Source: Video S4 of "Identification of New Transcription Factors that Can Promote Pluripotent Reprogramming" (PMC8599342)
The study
The authors compare chromatin accessibility and gene expression in human urine cells and H1 human embryonic stem cells to choose candidate transcription factors (TEAD2, TEAD4, ZIC3). They test each in reprogramming urine cells to induced pluripotent stem cells (UiPSCs), and test the resulting lines, including their ability to differentiate.

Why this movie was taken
It belongs to the test of differentiation towards heart muscle in culture. The line, UiPSCs-TEAD4, was made from human urine cells with non-integrating episomal plasmids carrying OCT4, SOX2, KLF4, SV40LT and the miR-302-367 cluster, plus TEAD4. The cells were put through an albumin-free cardiac protocol (GiWi2: CHIR99021, then IWP2) and filmed at day 15. Companion movies show H1, UiPSCs made without an added factor, UiPSCs-TEAD2 and UiPSCs-ZIC3. This is a single transmitted-light view with no fluorescent marker; the exact imaging mode, frame interval and playback speed are not stated. There is no clock or scale bar in the frames.

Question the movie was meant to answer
Does the day-15 culture show any spontaneous movement, and if so, where in the field and with what timing?

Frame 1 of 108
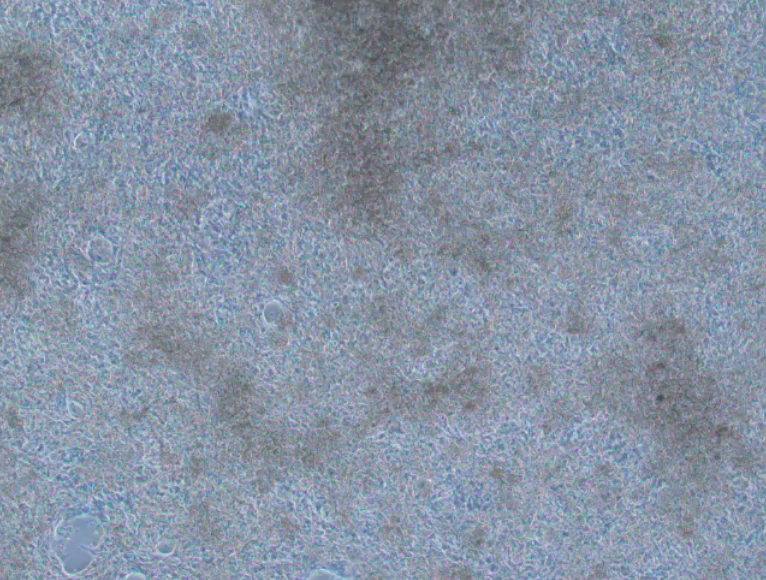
By day 15 of differentiation, the UiPSCs-TEAD4 cells have become a dense, continuous sheet, packed so tightly that individual outlines are hard to follow. Broad darker ridges and patches run through it, where cells are probably piled several layers deep and block more light. Small rounded clearings and one larger cell-free gap near a corner interrupt the sheet; the smooth, round ones could be vesicles or fluid-filled cysts instead.

In GiWi-type protocols generally, CHIR99021 inhibits GSK3 and so activates Wnt signalling, driving pluripotent cells toward mesoderm; IWP2 then blocks Wnt secretion, allowing cardiac progenitors to form. The resulting immature cardiomyocytes often fire spontaneously: membrane depolarisation admits calcium, the sarcoplasmic reticulum releases more, and sarcomeres shorten. Gap junctions pass the depolarisation on, so coupled cells contract nearly together and pull on non-contracting neighbours.

The movie asks whether this line makes tissue that does this. Repeated shortening and recoil, local or shared across the sheet, would support working, coupled cardiomyocytes; drift of the whole field would not. A single unlabelled frame cannot show beating or identify cell types, so the dark ridges cannot yet be called cardiac. For now, the culture is confluent and multilayered in places, with its contractile state unknown.

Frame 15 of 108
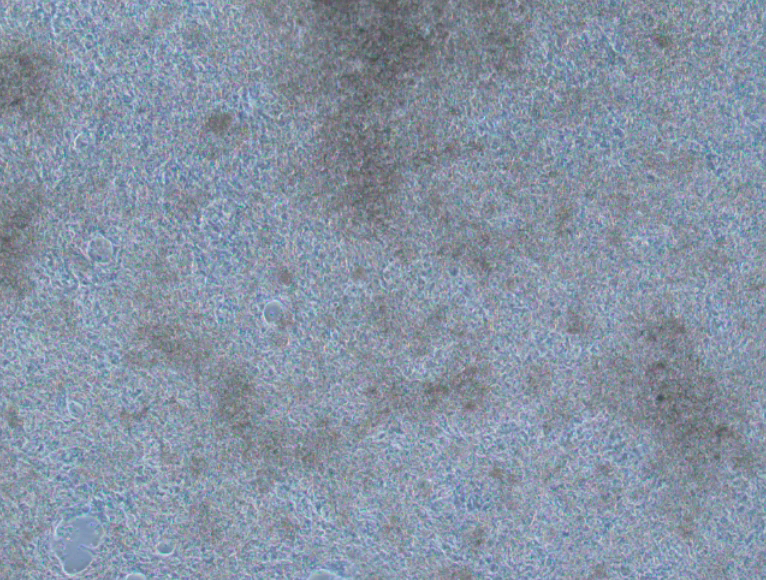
The sheet is mechanically quiet over this stretch: no group of cells visibly shortens or recoils. The thick ridges keep their shape and spacing, and the rim of the cell-free gap and the small rounded clearings stay put. Those borders should be sensitive indicators, because cells pulling nearby would probably distort them. The remaining fine-grained change among the cells is no larger than the flicker between neighbouring frames, so it is not evidence of twitching.

This stillness does not yet argue against cardiomyocytes. In other stem-cell-derived cardiac cultures, beats are often separated by rests of a second or more, while calcium is pumped back into the sarcoplasmic reticulum and the membrane slowly drifts toward its next firing threshold. With the frame interval unknown, these frames could fall within one such pause. Alternatively, this region may contain few contractile cells, or contractions too weak to move the crowded sheet. The stable field does give a resting baseline for judging later movement.

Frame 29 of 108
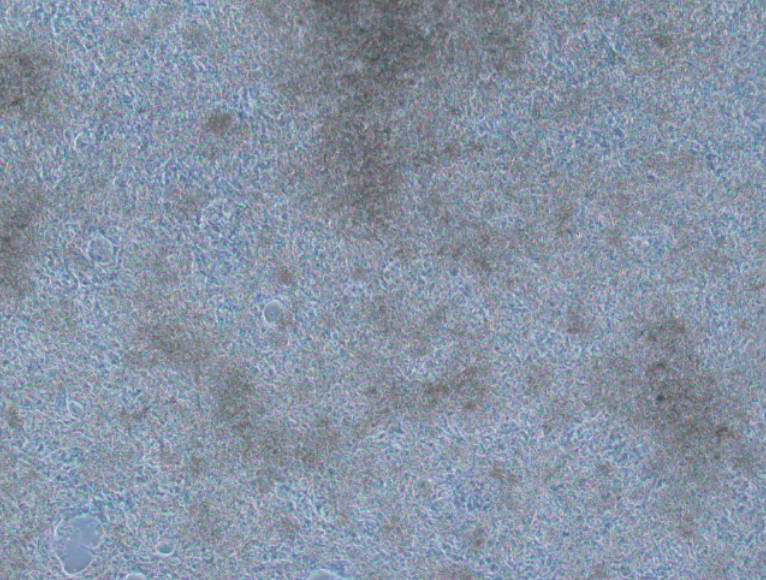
The sheet stays mechanically at rest, with no group of cells visibly shortening or recoiling. The piled-up ridges, the rounded clearings and the rim of the cell-free gap hold their positions through every frame of the interval, and fine changes in cell texture stay within frame-to-frame flicker.

The quiet stretch is now longer, which makes fast, vigorous, sheet-wide beating less likely. It still cannot separate a long diastolic pause from a lack of contractile cells, because the frame interval is unknown. If cardiomyocytes are present, they are probably relaxed between beats, with cytosolic calcium too low to engage the sarcomeres, or too few or weakly coupled to move the surrounding cells. The unchanged borders also show that the field is not drifting, so a later local displacement with recoil would be easier to attribute to the cells themselves.

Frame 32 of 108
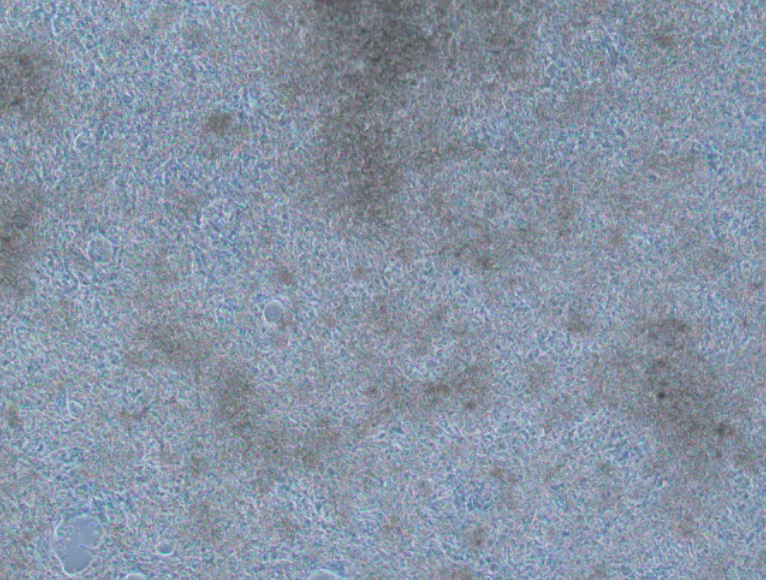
The sheet has begun its first visible contraction, and the whole half opposite the cell-free gap takes part. Everything is still until frame 30. Over the next two frames the tissue beneath and beyond the broad, dark ridge slides away from the gap side, while the ridge opposite the gap is drawn toward that incoming tissue. The two movements converge on the area between these ridges, which is probably where cells are shortening; the lower end of the ridge opposite the gap is pulled thinner, so it looks dragged rather than active. The largest displacement is already about 0.5% of the field width. The gap rim, the round clearings and the curved ridge stay still, so neither stage drift nor a whole-field focus change explains this.

If cardiomyocytes are responsible, a coupled group has probably depolarised, and rising cytosolic calcium has let myosin pull on actin and shorten their sarcomeres. The gap-side half may be uncoupled, non-contractile or not yet activated. No recoil has appeared; a return to the resting position, and then repetition, would distinguish a beat from a one-off shift.

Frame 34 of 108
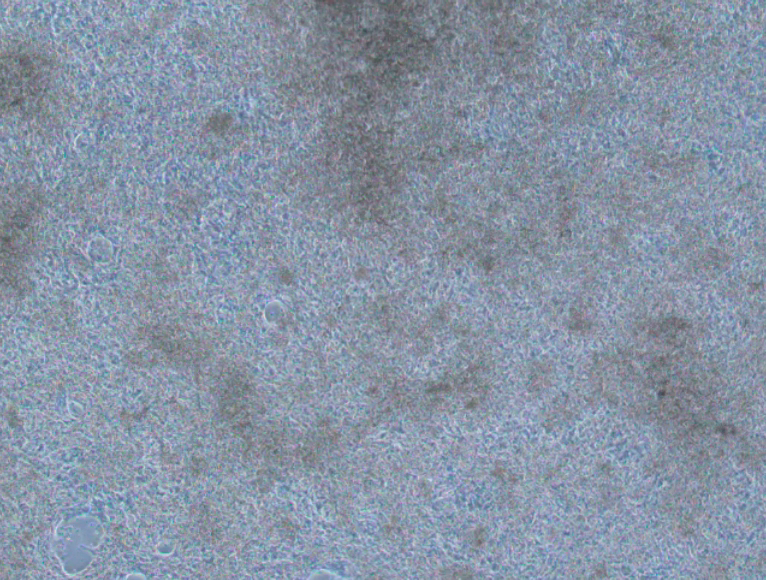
The half of the sheet opposite the cell-free gap is still contracting, and the pull now draws in tissue across the centre. The shortening zone between the broad ridge and the ridge opposite the gap has lost about 3% of its area. The small dense patches below the broad ridge travel away from the gap side by more than 0.5% of the field width, and the ridge opposite the gap moves further toward the zone. Its dark spot and lower clump move in slightly different directions, so the ridge is strained as well as shifted. The broad ridge itself is being stretched, while the curved ridge and gap rim have hardly moved.

If cardiomyocytes are driving it, sarcomeres in the far half are probably still shortening under rising calcium, and the broad ridge and centre follow as elastic tissue. The growing area of movement is at least partly mechanical tugging; a depolarisation spreading through gap junctions could add to it, and motion alone does not separate the two. The tissue has not begun to return, so a completed beat is still unproven.

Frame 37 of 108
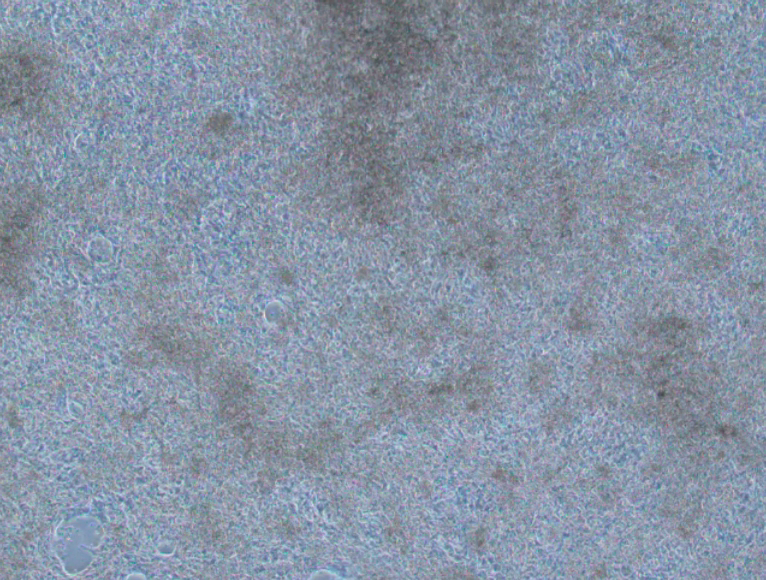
The contraction is still growing and reaching further across the sheet. The small dense patches below the broad ridge are pulled further from the gap side, to nearly 1% of the field width from rest, and the centre follows them. The far shortening zone has lost about 4% of its area. The ridge opposite the gap already slackens a little toward its resting place, while the tissue below the centre changes from stretched to slightly shortened. The curved ridge and the gap rim are only now nudged.

If cardiomyocytes drive the pull, the far group is probably near its greatest shortening, with calcium still high, while cells lower in the sheet are starting to shorten. The small return of the ridge need not mean that cells are relaxing, because a dragged ridge would also be pulled back as tissue below it becomes active. A passage of activity from the far half toward the lower sheet fits better than one fixed source, but conduction and tugging cannot be separated here. The tissue as a whole has not returned toward rest.

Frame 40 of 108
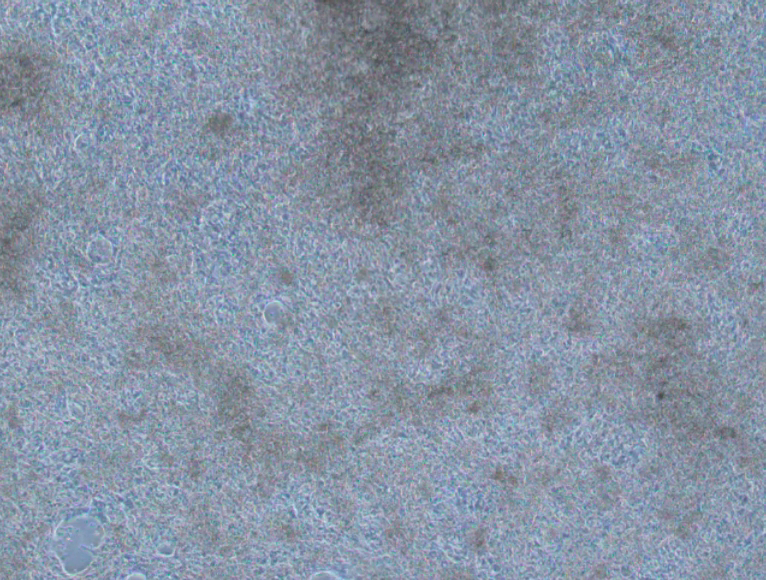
The contraction is now at about its greatest extent. The far shortening zone holds most of its lost area, and the patches below the broad ridge stay nearly 1% of the field width from rest. Shortening has also appeared in the lower sheet on the far side and along the edge beyond the gap-side clearings. Between these areas, tissue around the curved ridge is stretched, and the curved ridge is drawn toward the lower margin by about a third of a percent of the field width. The round clearing beside it shifts only slightly. The ridge opposite the gap continues back toward its resting position.

If cardiomyocytes are responsible, late-activated groups are shortening while the first group still holds tension, so cytosolic calcium is probably high over much of the sheet at once. The curved ridge and its surroundings behave as passive or weaker tissue pulled from several sides. The far ridge's return shows that local recoil can begin before the sheet as a whole relaxes. A beat still needs that general relaxation, and a repeat.

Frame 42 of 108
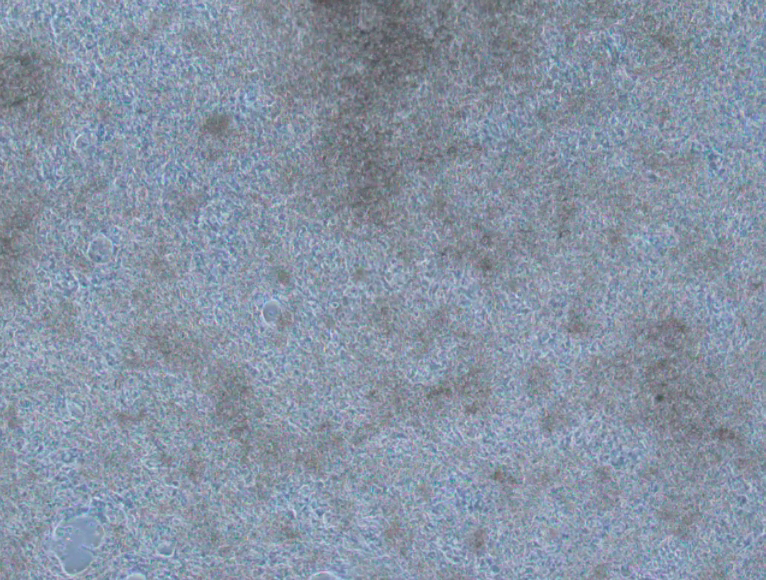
The contraction is changing sides: the far half is relaxing while the gap-side half begins to shorten. The small dense patches below the broad ridge move quickly back toward the gap side and cover about half the distance to rest, and the far shortening zone regains area. The ridge opposite the gap returns to, or slightly past, its resting place. Meanwhile the compact spot beside the broad ridge and the clearing near the curved ridge are drawn past their resting positions toward the gap side, and the tissue there loses area. The gap rim barely moves, so this is not stage drift.

Motion toward the gap side therefore has two parts: recoil of tissue pulled by the first contraction, and a new pull beyond rest. If cardiomyocytes are responsible, calcium is probably falling in the far group as SERCA and the sodium-calcium exchanger clear it, while a later-activated group near the gap side is shortening. Coming about ten frames after the first onset, with tissue still strained, this is better read as a later phase of the same contraction than as a separate beat.

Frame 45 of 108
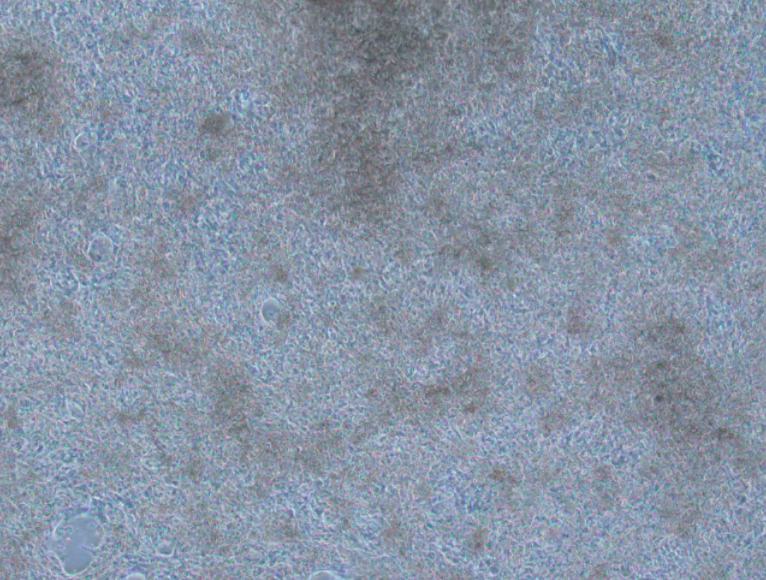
The gap-side half is now the contracting part of the sheet, while the far half has nearly relaxed. Tissue on the gap side of the broad ridge has lost about 3% of its area. The broad ridge is drawn past its resting position toward that tissue, and the clearing near the curved ridge moves the same way and slightly toward the compact spot. The small dense patches below the broad ridge, which had been pulled the other way, are almost back at rest, as is the tissue between them and the ridge opposite the gap. The gap rim moves very little.

The site of shortening lies beyond the compact spot, between it and the margin on the gap side. The broad ridge is stretched throughout, first one way and now the other, so its thickness does not mark it as the source of the pull. If cardiomyocytes are responsible, calcium has probably been cleared in the far group while it is still high in the later one. Tissue pulled past rest favours active shortening there over simple recoil, although elastic overshoot could add a little.

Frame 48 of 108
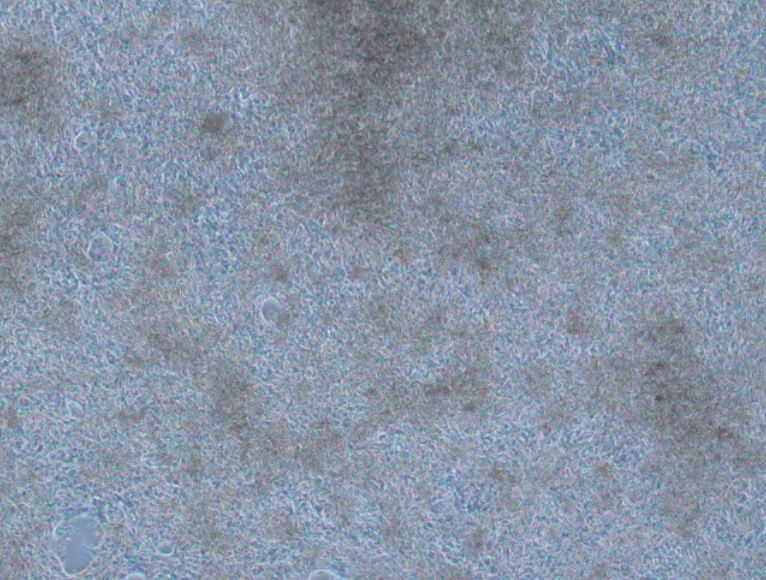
The gap-side contraction reaches its greatest extent, while the far half completes its return to rest. Tissue beyond the compact spot has lost a little over 3% of its area, and the broad ridge and the clearing near the curved ridge are drawn slightly further toward it. The small dense patches below the broad ridge are now within flicker of their resting positions. The curved ridge, which had been pulled toward the lower margin, also goes back, so the lower sheet is relaxing as well. The gap rim is displaced by less than a tenth of a percent of the field width.

If cardiomyocytes are shortening, the gap-side group is probably at peak tension, with calcium high enough to keep myosin cycling on actin, while the first group is in diastole. The two groups reach their peaks about ten frames apart. That lag could come from slow conduction, from weak coupling between the groups, or from different contraction speeds after nearly simultaneous excitation. In other hiPSC-cardiomyocyte sheets the order of contraction need not follow the order of electrical excitation (PMC7511828), so motion alone does not choose.

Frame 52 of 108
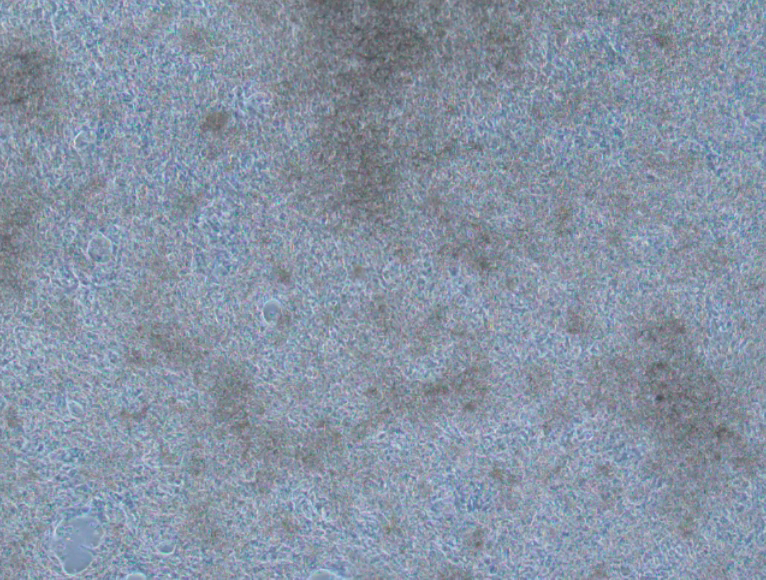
The gap-side half is now relaxing and recoiling, which ends the last active part of the contraction. The tissue beyond the compact spot has regained about half the area it lost. The compact spot, the small dense patch beside the clearing near the curved ridge and the clearing itself each cover roughly half the distance back to rest. The broad ridge follows more slowly, and its upper part is still well displaced toward the gap side. The far half, including the patches below the broad ridge, stays at rest, and so does the gap rim, so this is not stage drift.

If cardiomyocytes made the pull, calcium is probably falling in the later group and cross-bridges are detaching, so that titin, matrix and stretched neighbours draw the tissue back. Both halves have now shortened and returned in turn, the far half first. This argues against one-way creep and supports an active contraction with relaxation. Repetition in the same order would be stronger evidence of beating.

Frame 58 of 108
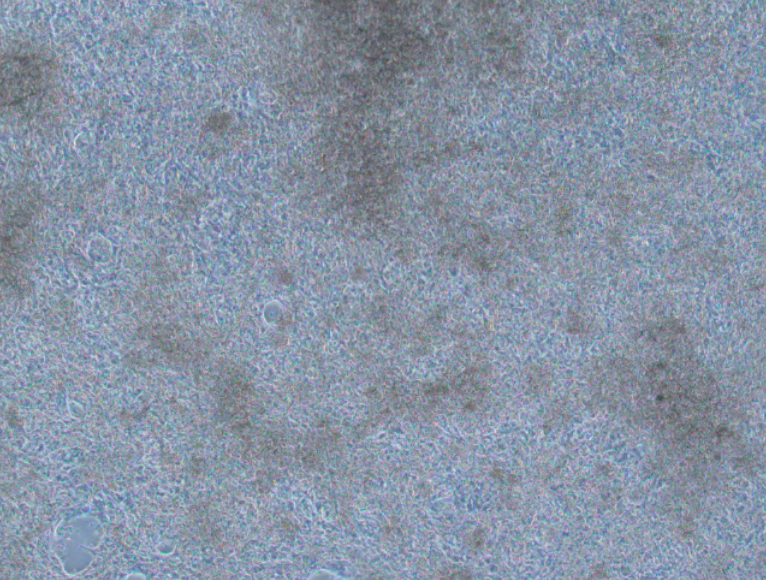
The sheet has almost finished recoiling. Remaining movement is confined mainly to the upper part of the broad ridge, which is still slightly displaced toward the gap side; the compact spot, the clearing near the curved ridge and the small dense patch beside it are within a fraction of a cell of their resting positions. The return slows as it nears completion, as elastic tissue would do once the active pull has gone. The gap rim and the ridge opposite it stay essentially still.

If cardiomyocytes made the pull, both groups are probably back in diastole, with calcium cleared and titin, matrix and stretched neighbours restoring length. The whole cycle, from first movement to near rest, has taken a little under thirty frames. The far half, the lower sheet and then the gap side shortened and recovered in turn, and the tissue came back close to where it began. That makes a single sweeping contraction and relaxation the simplest reading. Regular beating still needs the sequence to recur.

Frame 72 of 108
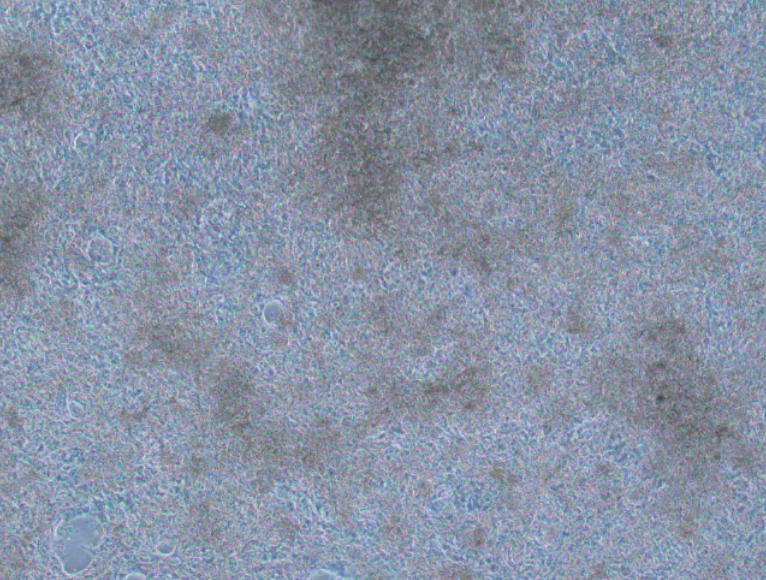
The sheet completes its recoil in the first few frames and is then at rest. The last displacement in the broad ridge fades by about frame 62, and the compact spot, the clearing near the curved ridge, the patches below the broad ridge and the ridge opposite the gap all lie where they did before the contraction. The tissue has therefore recovered elastically, without lasting creep.

The contraction and its relaxation occupied about thirty frames, and no new movement follows in this interval. If cardiomyocytes are responsible, they are probably in diastole, with low cytosolic calcium and relaxed sarcomeres, while the pacemaking cells drift toward threshold. In other hiPSC-cardiomyocyte cultures this automaticity involves both membrane currents and rhythmic calcium release from the sarcoplasmic reticulum (PMC13466060). The full return to the starting position argues against a one-way disturbance of the dish, but one cycle cannot establish a rhythm.

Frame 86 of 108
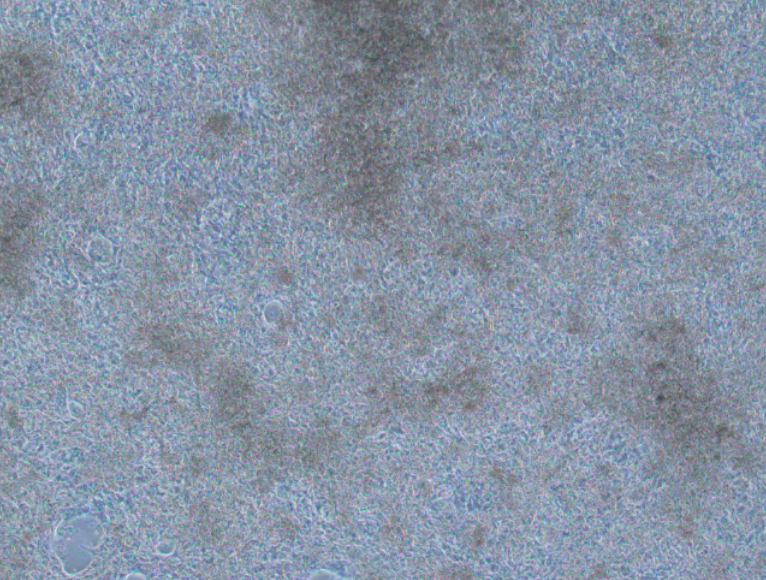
The sheet stays at rest, with no new contraction. The compact spot beside the broad ridge, the clearing near the curved ridge and the small patches next to it hold their positions in every frame, as do the ridge opposite the gap and the gap rim. The recoiled tissue is therefore mechanically stable rather than still creeping.

The rest has now lasted about twenty-five frames, approaching the length of the stillness before the first movement. That fits one sweeping contraction between long pauses, although a single cycle cannot establish a period. If cardiomyocytes are present, they are probably still in diastole, with a slow or irregular pacemaker not yet at threshold. A one-off disturbance of a weakly contractile sheet remains possible; only renewed movement at the same site would argue against it.

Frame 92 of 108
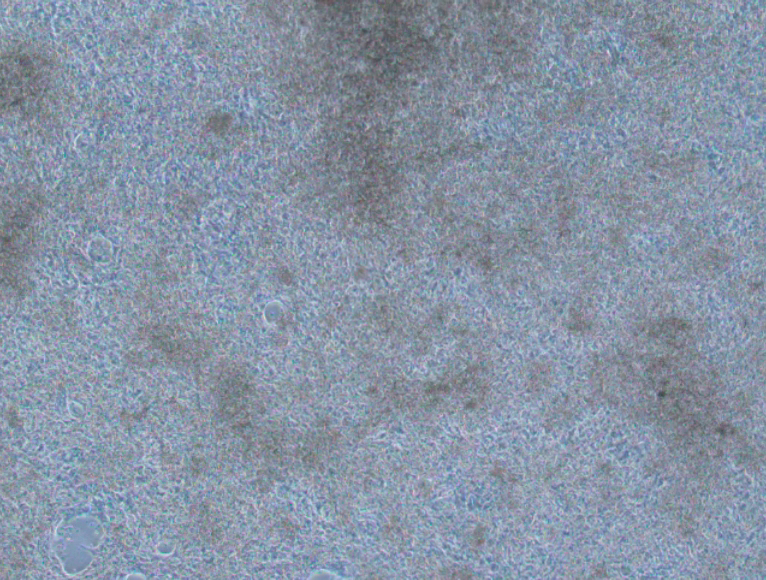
The sheet has begun a new contraction in the same place as the first, the half opposite the cell-free gap, after a rest of nearly thirty frames. The far edge stirs faintly at frame 89, and by the last frame step the whole half is moving. Tissue beneath and beyond the broad ridge slides away from the gap side, and the ridge opposite the gap is drawn toward it, so both converge again on the area between them. The clearing near the curved ridge is barely tugged, and the gap rim stays fixed.

This onset comes 59 to 60 frames after the first and follows the same pattern of displacement, which makes a one-off disturbance unlikely and supports a repeating contraction. If cardiomyocytes are responsible, a pacemaking group has probably reached threshold again, and calcium entry and release are shortening coupled cells that tug on passive neighbours. The shared starting side suggests that the same region leads each time, though the pacemaker itself could lie outside the field. Two onsets give only one interval, not a proven rhythm.

